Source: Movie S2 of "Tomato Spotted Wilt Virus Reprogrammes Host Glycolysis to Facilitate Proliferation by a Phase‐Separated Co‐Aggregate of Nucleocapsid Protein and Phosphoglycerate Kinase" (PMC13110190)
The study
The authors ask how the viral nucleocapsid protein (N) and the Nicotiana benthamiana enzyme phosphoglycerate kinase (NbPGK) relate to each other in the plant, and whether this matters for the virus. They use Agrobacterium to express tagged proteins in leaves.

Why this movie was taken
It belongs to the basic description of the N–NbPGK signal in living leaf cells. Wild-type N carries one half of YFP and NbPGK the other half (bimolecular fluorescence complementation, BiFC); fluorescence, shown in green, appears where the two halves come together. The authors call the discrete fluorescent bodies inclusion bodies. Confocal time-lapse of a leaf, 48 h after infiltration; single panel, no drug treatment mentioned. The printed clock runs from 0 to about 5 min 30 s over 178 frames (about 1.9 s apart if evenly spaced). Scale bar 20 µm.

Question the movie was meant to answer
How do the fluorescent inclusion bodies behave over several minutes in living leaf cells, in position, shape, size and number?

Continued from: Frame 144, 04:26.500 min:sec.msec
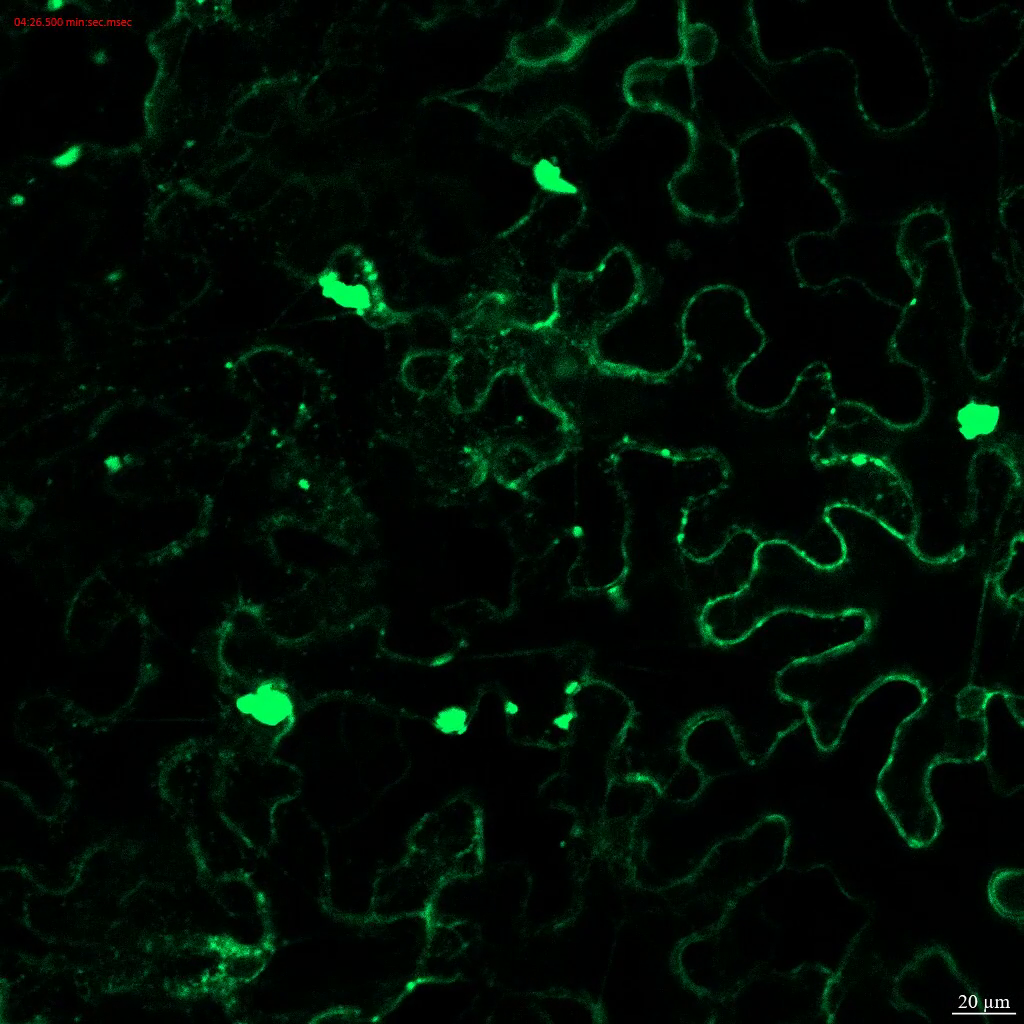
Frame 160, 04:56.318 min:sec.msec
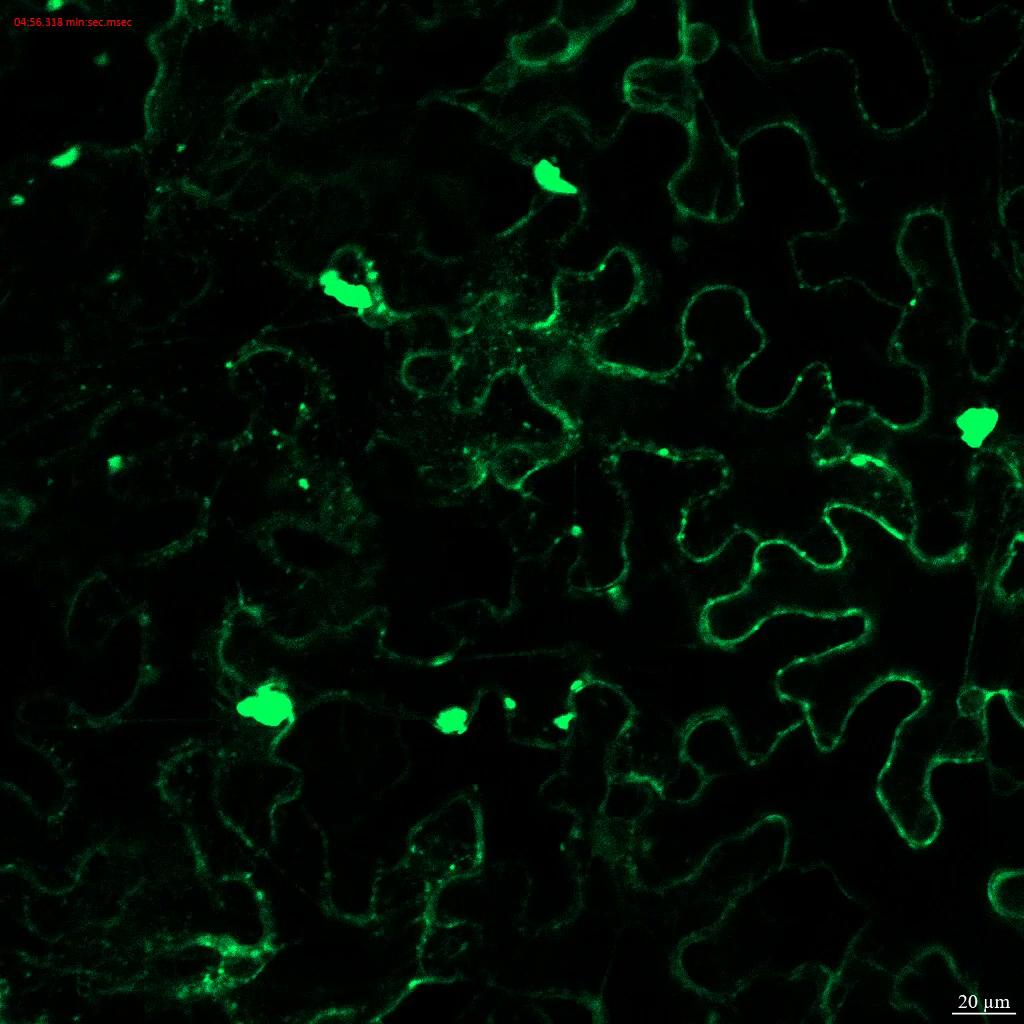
A small inclusion body splits in two. On the wall beside the mass with the companion, the clefted body, by now about 7 µm long, separates by about 04:42 into two bodies of roughly 3 and 3.5 µm whose centres lie about 3.5 µm apart. Together they carry most of the parent's signal, which favours fission over loss from the section. Its cause is not visible; flow along the wall could draw out soft material, or a loose cluster could be coming apart. The smaller product then dims.

The right-hand mass shifts about 2 µm along its cell and goes from blocky to wedge-shaped without changing its area, so it has probably turned, though slow deformation is possible. The cleft in the left-hand mass persists, and the joined companion and mass stay as one oblique, lobed body.

The elongated body on the lobe wall right of centre comes into contact with the row of puncta next to it and the two read as one longer body, which may be clustering rather than stretching. Beside it, strands form a small mesh.

Elsewhere, the crosswise strand in the upper right lobe is lost again, and the thick trunk low in the field thins and its side link breaks.

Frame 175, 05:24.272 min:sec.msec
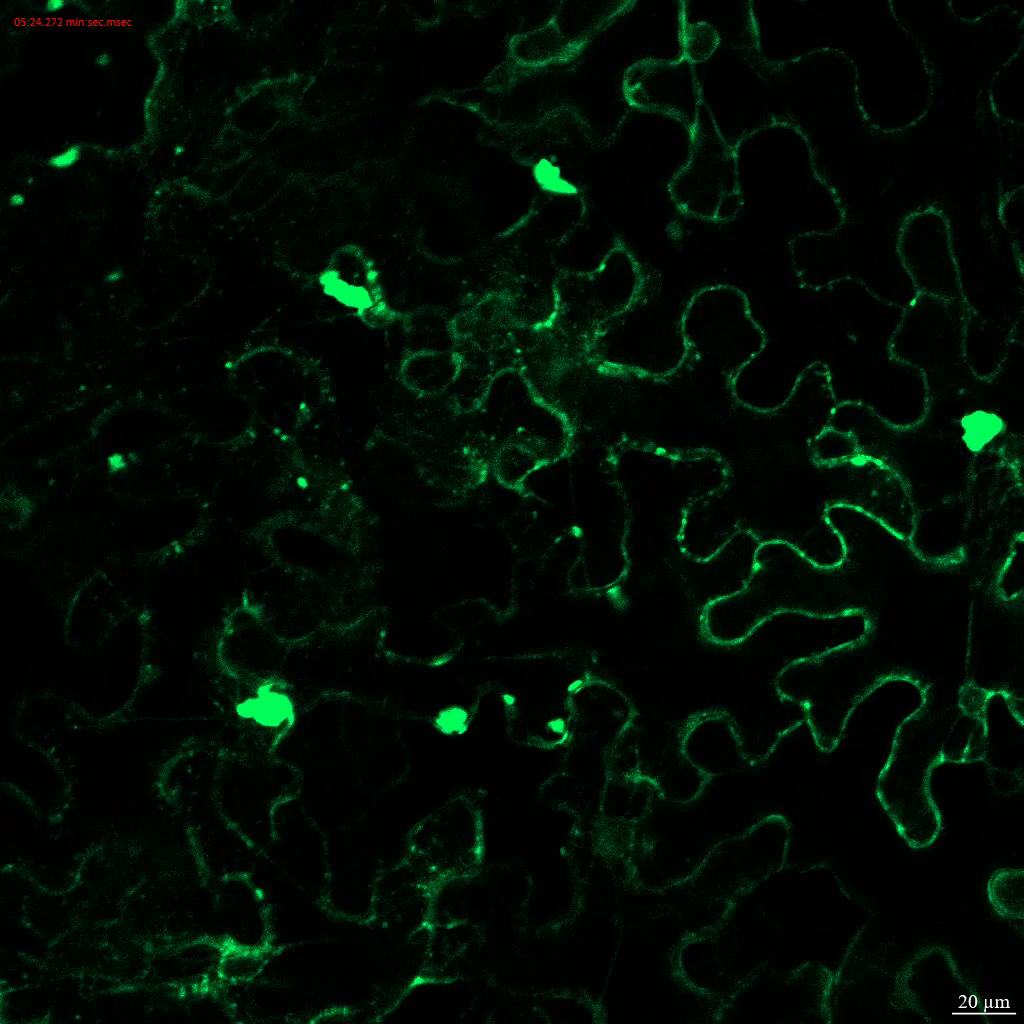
The two products of the earlier split stay apart, the larger becoming rounder and the smaller fading, so the separation lasts for at least half a minute. The right-hand inclusion body keeps changing outline while staying in its neighbourhood: its wedge broadens into a blunter, lobed form and shifts only 1–2 µm. Its area and proportions hold nearly constant, which favours an irregular body turning in the streaming cytoplasm.

In the row below centre, the small wedge moves about 2 µm and becomes more compact. Between about 05:17 and 05:24 the knob at its corner thins away and a bright crescent reappears on the opposite side, roughly reversing the earlier change. Such reversal fits a body and a soft rim shifting past one another. The body above it still shows a thin parallel stripe along the wall, and the two stay separate.

Strands keep turning over: the mesh beside the elongated body tightens into a closed loop, and a strand again crosses a lobe above the right-hand mass.

Over nearly five and a half minutes, large bodies are long-lived and slow, while one small body has divided and one companion has joined its mass. Near-irreversible YFP and saturation leave internal molecular exchange unmeasured here; photobleaching recovery could probe it.

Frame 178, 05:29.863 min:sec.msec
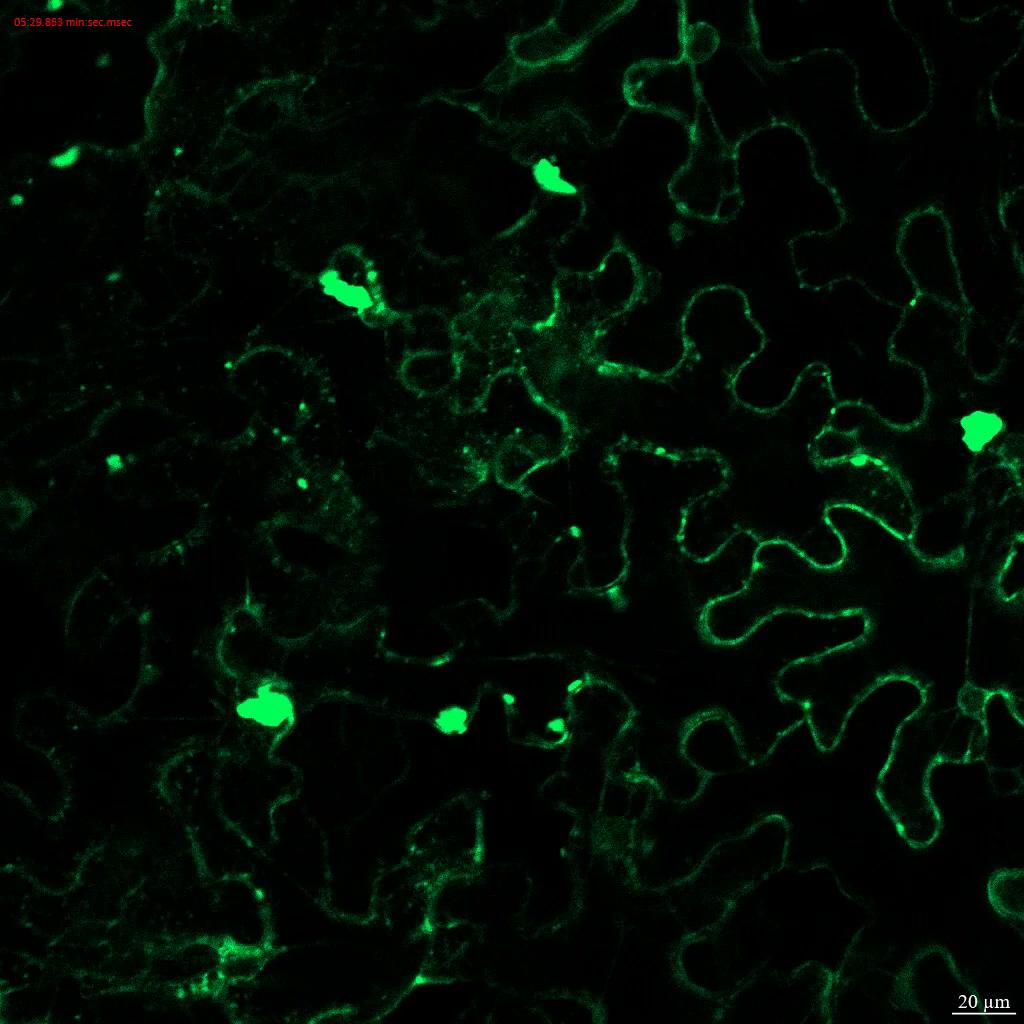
The system barely changes over these last five to six seconds: the large inclusion bodies keep their places, number and lobed outlines. The right-hand body holds position, size and orientation, so its earlier turning has slowed or paused. The companion and its mass remain one joined body that has not rounded up, and the two products of the split on the wall beside it remain apart.

The small body in the row below centre keeps the form it has just taken, a compact body with a bright crescent beside it, so its last change was a switch between two arrangements rather than a continuing relaxation into a droplet. On the lobe wall right of centre, the elongated body still has fine puncta lined up beside it, and the cytoplasmic loop next to it persists. Below the right-hand mass, the fine links around the strand node shift slightly, probably through continued actomyosin remodelling.

The movie therefore ends with long-lived, slow-moving large bodies in living, streaming cytoplasm, and with joining and splitting seen only on a small scale. Whether actin, ER or crowding holds the large bodies there would need a perturbation such as an actin inhibitor.

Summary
N and NbPGK, each carrying half of YFP, form a dilute cytoplasmic pool and concentrated inclusion bodies in pavement cells. Streaming cytoplasm, probably driven by actomyosin, rebuilds strands within tens of seconds: the bridge across one cell lobe is lost by 02:46, back by 03:51 and gone by 04:27. Large bodies persist and move slowly. The upper central mass stays put from 0 to 05:30, the left-hand mass drifts about 3 µm, and the right-hand mass and the mass with a companion drift about 5 µm each. They move in different directions while the cell outlines stay fixed, so stage drift does not explain this. The companion is separate until about 02:00, touches its mass by 02:07 and is broadly joined from about 02:16. A small body on the wall beside that mass gathers into one by 03:18, constricts, regathers, and divides into two by about 04:42. The right-hand mass changes from blocky to wedge-shaped to blunt between 04:27 and 05:24 at constant area, probably by turning. A cleft opens in the left-hand mass after about 03:50.

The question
Large bodies are long-lived and move from almost nothing to about 5 µm in 5.5 min. Small ones range from static to tens of micrometres, at up to about 1.2 µm/s. Shapes change modestly, by turning, soft deformation or both, and the sectioned area of large bodies changes little. Number changes twice in ways that can be followed: the companion joins its mass, and a 7 µm body splits into two of about 3 and 3.5 µm that together keep most of its signal. Both are probable rather than certain fusion and fission, because saturation and a single optical section cannot exclude overlap or a loose cluster coming apart. The left-margin body disappears by 02:46, probably out of focus. Internal exchange is not measured in this movie.

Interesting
1. The companion joins without rounding up over three minutes, and the small body first reverses its constriction before dividing. This suggests soft but viscous or gel-like material, shaped by cytoplasmic flow as much as by surface tension. In a separate photobleaching movie from the same study, a bleached spot inside an N–NbPGK body regains very roughly half of its lost signal within three minutes, so molecules can move inside such a body even though split YFP itself reassembles irreversibly (PMC4100113). Confidence is moderate; unsaturated z-stacks would test it.

2. Small bodies move in two ways. One upper-left punctum travels about 17 µm in nearly one direction at roughly 3 µm per minute. Another, low in the field, pauses for nearly a minute and then darts about 18 µm in 15 s (01:20–01:35), within the speed range of organelles in this species (PMC4591342). Intermittent tethering and release, perhaps on ER or actin, could give both. Latrunculin B with ER and actin markers would test it.

3. A rounded compartment about 10 µm wide below the right-hand mass has a labelled rim and faint interior, and strands meet it; one runs up toward the mass by 04:56. It is probably a nucleus. In other work, TSWV N alone lies at the nuclear periphery and cell margins two days after infiltration (PMC12451621). Confidence is low to moderate. A nuclear marker and non-interacting BiFC controls would test it; the latter matter because the YFP halves can also self-assemble (PMC4100113).

